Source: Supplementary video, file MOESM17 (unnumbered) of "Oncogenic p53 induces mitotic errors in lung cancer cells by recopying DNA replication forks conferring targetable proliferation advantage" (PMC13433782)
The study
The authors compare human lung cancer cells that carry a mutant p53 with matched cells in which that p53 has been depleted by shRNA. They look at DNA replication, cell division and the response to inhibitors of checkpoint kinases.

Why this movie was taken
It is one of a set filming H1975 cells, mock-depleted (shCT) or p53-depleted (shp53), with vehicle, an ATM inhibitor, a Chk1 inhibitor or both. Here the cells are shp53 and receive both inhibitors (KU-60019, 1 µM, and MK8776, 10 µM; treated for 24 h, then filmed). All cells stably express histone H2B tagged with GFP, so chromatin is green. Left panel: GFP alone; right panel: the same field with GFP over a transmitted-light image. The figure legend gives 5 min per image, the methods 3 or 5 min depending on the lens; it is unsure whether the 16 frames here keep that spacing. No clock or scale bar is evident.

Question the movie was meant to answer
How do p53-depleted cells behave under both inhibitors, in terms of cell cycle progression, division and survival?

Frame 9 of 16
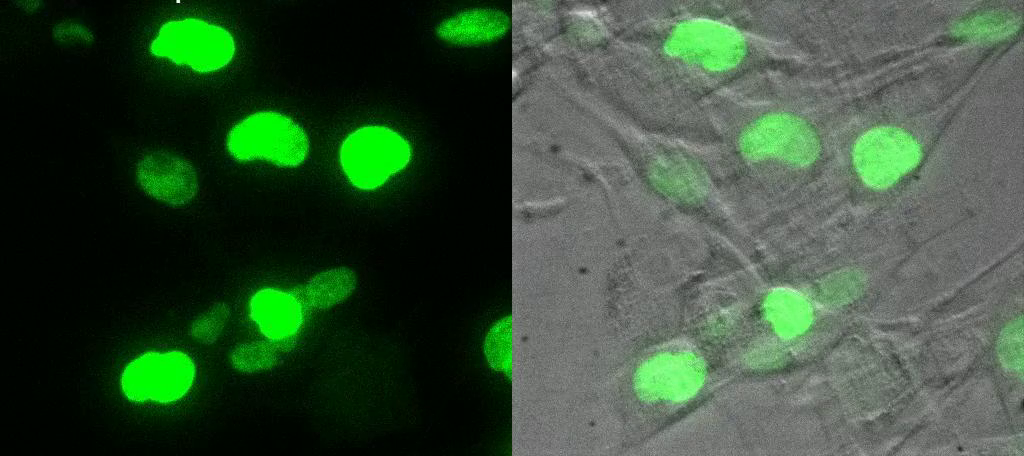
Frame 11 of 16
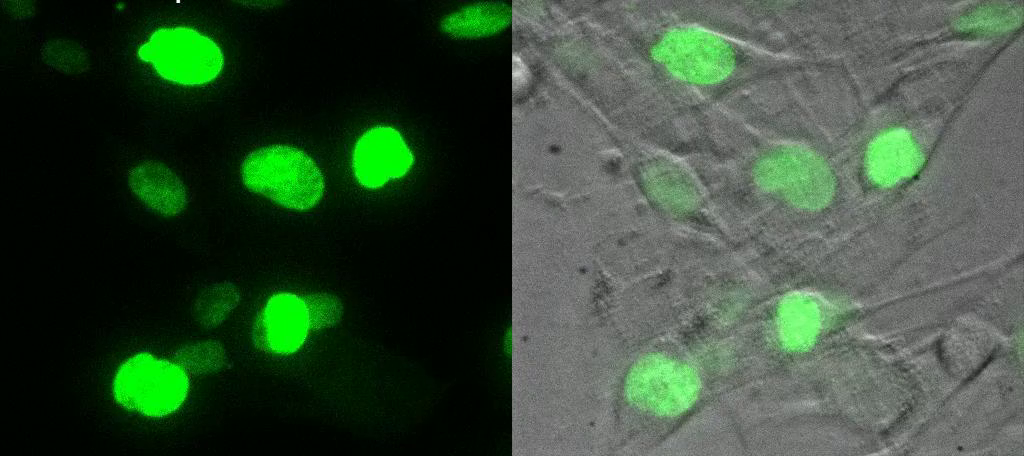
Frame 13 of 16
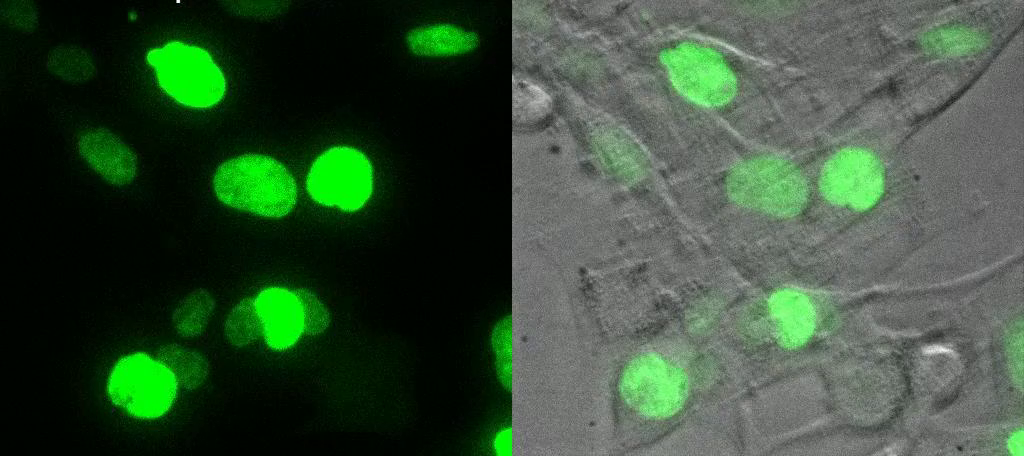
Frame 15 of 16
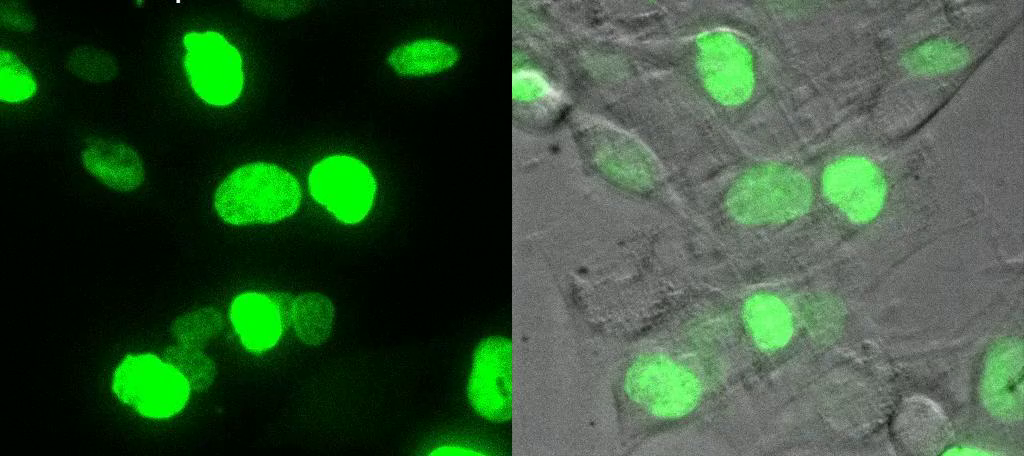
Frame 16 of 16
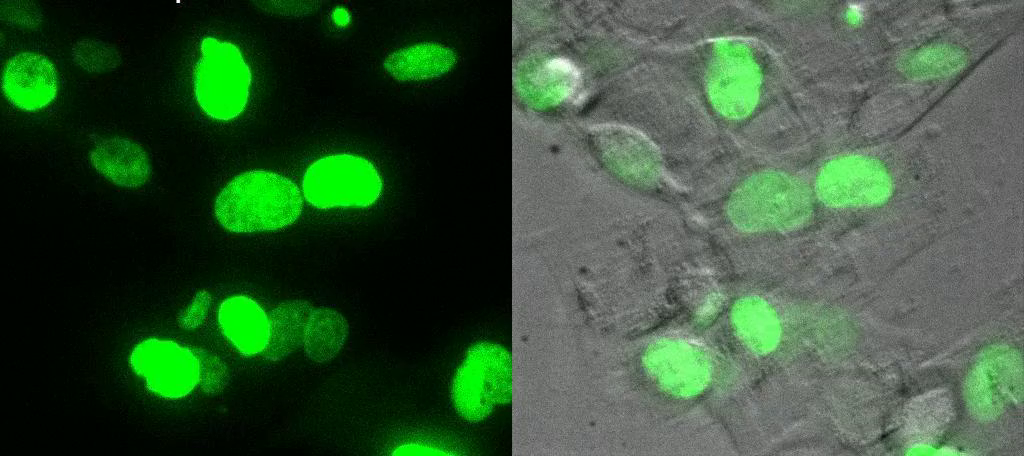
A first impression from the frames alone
Abrupt rounding and chromatin compaction of a daughter after an outwardly normal division. Seen: a dim, flat interphase daughter becomes a short, smooth, brighter bar within one frame while its cell becomes small, round and refractile; its sister stays a dim oval. Known: apoptosis often begins with rounding and chromatin compaction, and damage from the previous S phase can kill daughters after mitosis. Inference: delayed, sister-asymmetric death under ATM plus Chk1 inhibition, so scoring only the mitosis would miss the toxicity. Detachment with the nucleus seen edge-on is an alternative, and the movie ends here.

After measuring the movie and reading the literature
Daughter cell suddenly rounds in last frame
In the very last frame, one of two daughter cells that had divided normally and spread abruptly rounds up and its nucleus becomes a small bright bar; the movie stops there, so this one case cannot be told apart from a brief loss of attachment or the start of cell death.

The tests that would decide this case cannot be run: the film ends at the first rounded frame, there is no death reporter, and there is no z-stack. What follows concerns one daughter cell in one frame.

The event itself is real. The arrowed cell divides around frames 3-8, and both daughters spread and look like ordinary dim interphase nuclei from about frame 10 to frame 15. In frame 16 the upper nucleus falls from about 1,500 to 727 pixels in area, brightens 1.7-fold and becomes a smooth bar, while two reference nuclei hardly change. The cell body becomes round, with transmitted-light contrast rising from 8 to 20, less than at telophase, 29-35. Total GFP is roughly kept (0.8-1.1 fold), which argues against a new metaphase nine frames after the first.

Its meaning is open. In MOESM13 (mutant p53 present, both inhibitors) one flat interphase cell rounds in one frame with a similar nuclear change: area 0.56-fold, brightness 1.75-fold, total GFP unchanged. It then breaks into lobes while its neighbour stays flat. So a death can start this way. Against that reading, the present cell has half the transmitted-light contrast, no blebs and no fragments. In the vehicle movie of p53-depleted cells (MOESM14), one daughter stayed small, round and refractile after telophase and then spread normally; it had not spread beforehand, so it is an imperfect control. Constant GFP fits a tilted nucleus as well as a compacted one. I put early death at 45% and transient rounding or tilt at 45%. Asymmetry is weak: the sister is partly hidden and its measured area also fell by about a fifth. None of the five other movies shows a proven repeat.

The paper already plots the broader possibility. Figure 7D includes one of about 31 p53-depleted cells under both inhibitors that divides, pauses and dies, beside five that die without dividing. Its representative cell gives two spread daughters. Scoring therefore does not stop at mitosis, contrary to the first reader's concern, although sister pairs are not plotted. The nearest paper I opened, PMC6572811, followed Chk1-inhibited cells before, during and after mitosis and reports death outside and during mitosis; PMC8524847 is similar.

The observation is confirmed, its cause is undetermined, and delayed death is a known kind of outcome. No claim about the drugs, p53 or sister pairs in general is supported. Tracking daughter pairs with a caspase reporter in all treatments would decide it.

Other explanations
(1) Transient detachment or rounding, with the nucleus tilted or squeezed: about 45%. For: roughly conserved integrated GFP (0.8-1.1x) fits tilt as well as compaction; cells crowd and crawl over each other here; in shp53 DMSO 1 of 1 followed round daughter with a small nucleus (frame 18: 999 px, contrast 45) was spread by frame 20 (2142 px, contrast 6.5) (its GFP is partly saturated). Against: that cell had not spread beforehand, and 0 cases of re-rounding followed by respreading were found. (2) Metaphase plate of a second mitosis: about 5%. Against: only nine frames after anaphase, integrated GFP not doubled, cell smaller than the mother in mitosis (by eye). (3) Another cell drifting in while the daughter is hidden behind a bright nucleus: about 5%; against: the bar lies about 14 px from the frame-15 centroid and the visible nuclei are all accounted for. (4) Focus, gain or display artefact: not supported, reference nuclei are steady.

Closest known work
Nearest opened: PMC6572811 (passages): head and neck cancer cells under a Chk1 inhibitor, filmed 24 h every 3 min, with pre-mitosis, mitosis and post-mitosis bars; reports non-mitotic apoptosis and death in mitosis. Same: single-cell fate past mitosis under Chk1 inhibition. Differs: tumour type, drug, no ATM inhibitor, no sister pairs in the passages read. PMC13433782 (source; passages and Fig. 7 opened): same cells and drugs, mitosis-then-death plotted for one shp53 cell. PMC8524847 (passages): H2B-GFP liver cancer cells with MK-8776 and/or a CDC7 inhibitor, death in mitosis and interphase scored; no sister pairs in the passages read. PMC8007816, PMC4279392, PMC4488665: abstract openings only. Left as new: at most the unproven sister-pair difference in one cell pair.

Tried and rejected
Global brightness, focus and drift: reference nuclei steady between frames 15 and 16. First segmentation merged the touching sisters in frames 14-15 (1788 and 2140 px); redone with a hand cut. Lower-daughter outlines in frames 11-12 failed (seeds off) and are not used. Second mitosis judged unlikely from GFP content, cell size and timing. DMSO intensities are saturated, so only area and transmitted-light contrast are used. A spread daughter re-rounding in vehicle was looked for in MOESM14: 0 found; a round cell at frames 32-35 has no traceable origin and was not counted. No exhaustive count of daughters per treatment was made, so no rates are claimed.

